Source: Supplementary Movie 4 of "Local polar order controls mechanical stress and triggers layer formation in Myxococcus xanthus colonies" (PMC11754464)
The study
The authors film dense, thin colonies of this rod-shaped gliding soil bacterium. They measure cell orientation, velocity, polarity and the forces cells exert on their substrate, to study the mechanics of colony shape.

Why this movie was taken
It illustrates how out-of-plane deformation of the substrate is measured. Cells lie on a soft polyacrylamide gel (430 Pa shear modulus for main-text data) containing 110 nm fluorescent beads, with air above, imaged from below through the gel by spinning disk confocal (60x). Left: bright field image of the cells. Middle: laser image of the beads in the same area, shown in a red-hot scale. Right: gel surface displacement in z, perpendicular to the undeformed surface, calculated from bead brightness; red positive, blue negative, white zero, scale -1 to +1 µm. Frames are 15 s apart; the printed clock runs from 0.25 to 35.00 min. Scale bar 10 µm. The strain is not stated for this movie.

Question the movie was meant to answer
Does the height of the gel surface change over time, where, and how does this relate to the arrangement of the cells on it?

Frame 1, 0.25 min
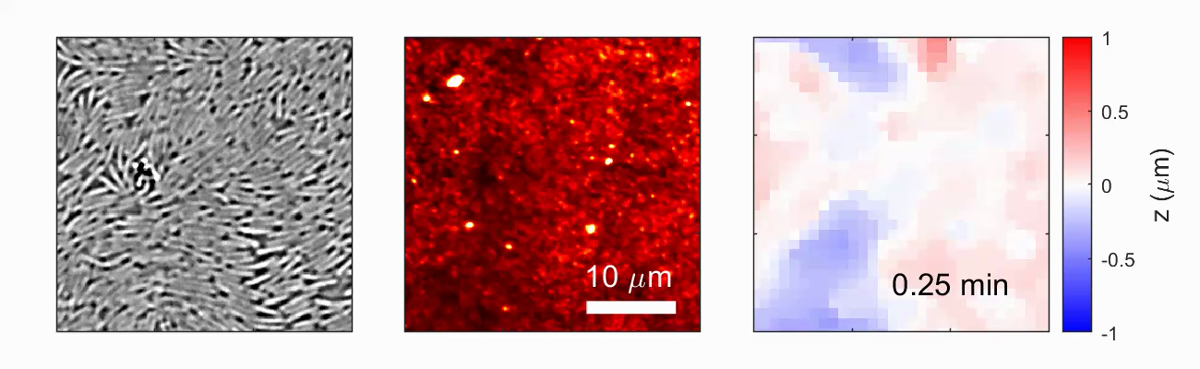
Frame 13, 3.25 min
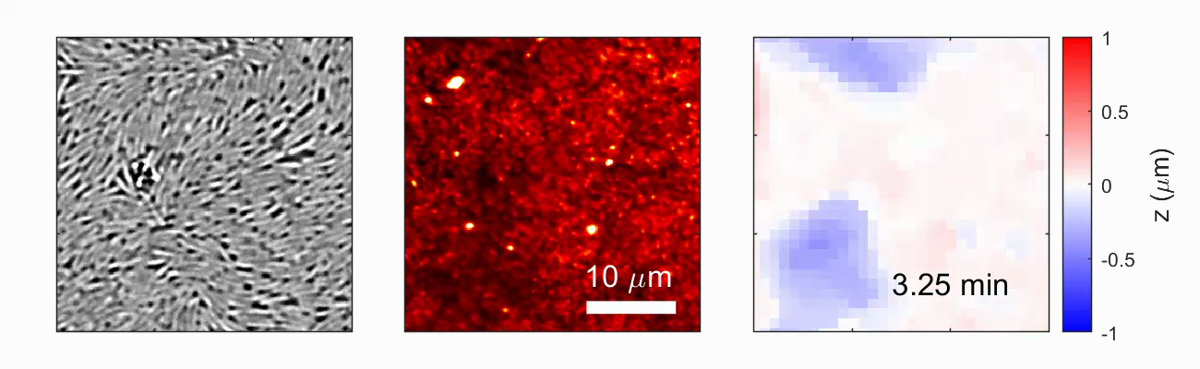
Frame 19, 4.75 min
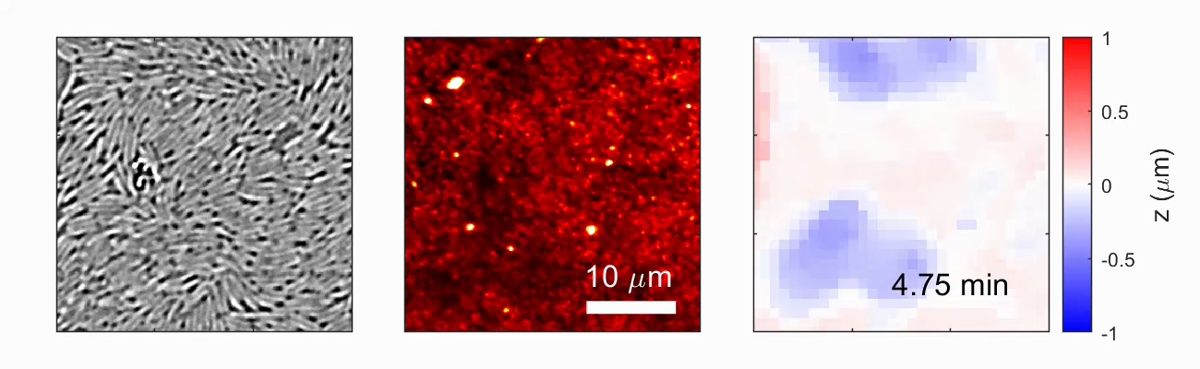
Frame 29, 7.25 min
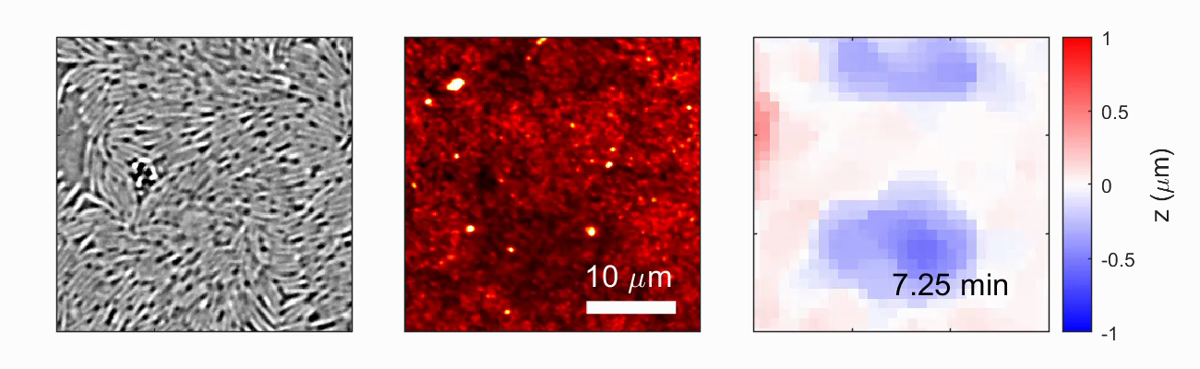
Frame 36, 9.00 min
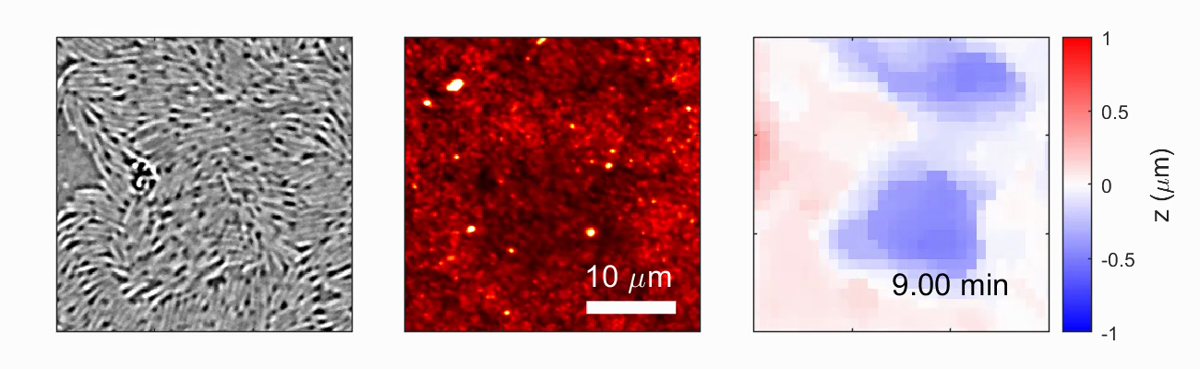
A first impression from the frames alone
Gel height looks like flotation: the colony top may stay flat while the gel takes up layer thickness. Seen: gel is about +0.3 to +0.4 µm under the large gap, near zero under clean aligned rods, and about -0.4 to -0.6 µm under mottled rods, with plateaus rather than smooth bowls. Established: for water on a gel of a few hundred Pa, the ratio of surface tension to shear modulus is of order 100 µm, far above these patterns, so surface tension could dominate unless it is strongly lowered. Inference: a nearly flat liquid surface may force each extra layer to sink by about its own thickness. Depth would then report layer number rather than active cell pressure.

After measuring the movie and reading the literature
Soft gel sinks beneath extra cell layers
On very soft gel, a second layer of bacteria probably sinks into the gel instead of bulging into the air, because water's surface tension keeps the colony top flat; the authors already state and draw this in their supplement, and this movie alone does not test the cause.

When cells of Myxococcus pile into a second layer on very soft gel, either the wet top bulges or the gel sinks. The first reader proposed that the gel sinks because the water surface resists bending. The tests that would prove this (imaging the top surface, varying stiffness, flooding) cannot be run on this movie, so the cause is inferred.

What is seen is one movie with one persistent gap and one connected sunken area. Gel at the gap averages +0.21 to +0.30 µm at the left edge while it is open and returns to near zero once cells fill it. Gel under aligned cells is near zero. Sunken gel has median -0.35 and minimum -0.69 µm, with fairly flat interiors. Cells over sunken gel are less aligned in 130 of 140 frames, though frames are not independent and the association is weak against a time-shifted null. Brightness recovers, so bleaching is not the cause.

Several measurements go against a strict reading. Only 1 of 4 raised patches is at a gap; three smaller ones lie under continuous cells. Heights do not form integer steps. Bright-field contrast does not follow height. Displayed bead brightness changes more than the published calibration slope would suggest, so the absolute scale is unverified.

The explanation is still the best available. Water-like tension on 430 Pa gel should leave the gel with over 90% of the thickness change for these patterns; this drops to about half only near 0.003 N/m. Active pressure alone would need normal stresses of 36 Pa rms, above the published mean tractions, and something above to push against. The paper matches gel volume to cell inflow in seven regions, with a fitted layer thickness of 0.46 ± 0.18 µm. Movies 1, 5 and 7 do not show height and cannot repeat the test.

The idea is not new. Supplementary Fig. S3 draws it: on stiff substrate the water surface follows the cells; on soft gel it stays flat and the cells are embedded. Section VII says the interface 'remained relatively flat' and the 'second' layer grew below the 'first', and its Fig. S24 is this movie. Depth is already converted to layer number and used in the main figures' layer maps. The searched main text does not discuss it.

What remains is a caveat, not a discovery: depth here is a graded quantity, and raised gel is not always a gap. Smoothing or brightness error may account for both. I score the finding as partly confirmed, plausibly explained, and already in the source paper.

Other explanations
1. Active cell pressure sets depth, without a near-flat top: about 0.1. The map needs 36 Pa rms normal stress, 0.5-99.5 percentile -99 to +89 Pa (half-space estimate), above the mean traction of 7-13 Pa in Fig. 3f, although single tractions reach tens of Pa. A downward push still needs an upper reaction. Not tested here.
2. Mixed case, top bulges by a substantial fraction of a cell: about 0.1. Needs γ near 0.003 N/m (gel share 0.39-0.69). Not excluded; the fitted 0.46 ± 0.18 µm disfavours it but its error is wide.
3. Brightness artefact: about 0.05 for the whole pattern, higher for small patches. Beads are excited and viewed from below, so cells are not in that path, and the sign agrees with the z-stack calibration. The brightness mismatch and the 3 raised patches without gaps are what it could explain.

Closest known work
PMC11754464 (source, opened): same movie, same flat-surface explanation, same use of depth as layer number. Left as new: nothing in the explanation; only the proposed direct tests and the caveat that heights here are not discrete.
PMC11752065 (passages opened): M. xanthus on polyacrylamide of different stiffness; passages returned concern spreading, slime and adhesion, not gel height or a flat meniscus.
PMC7556879 (passages opened): V. cholerae and P. aeruginosa biofilms deform hydrogels by growth-driven buckling and adhesion, in microfluidic chambers; different mechanism.
PMC11069407 and PMC4616241 (abstracts only): elastocapillary deformation by tumour spheroids; surface tension limiting B. subtilis swarms.

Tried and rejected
Bright-field contrast as layer marker: no relation to z (r = 0.08). Strict gap threshold (40): no hits because windows overlap cell edges; a smaller window found 3 stretches of the one gap. Integer plateaus by mixture model: not found. Splitting sunken areas into independent events: they merge into 1 object, so no event count is claimed. Raised gel as a gap marker: fails for 3 of 4 patches. Bead brightness as independent check: circular. Movies 1, 5, 7 as repeats: none displays z. A paper on capillary interactions in bacterial colonies was sought but not returned.

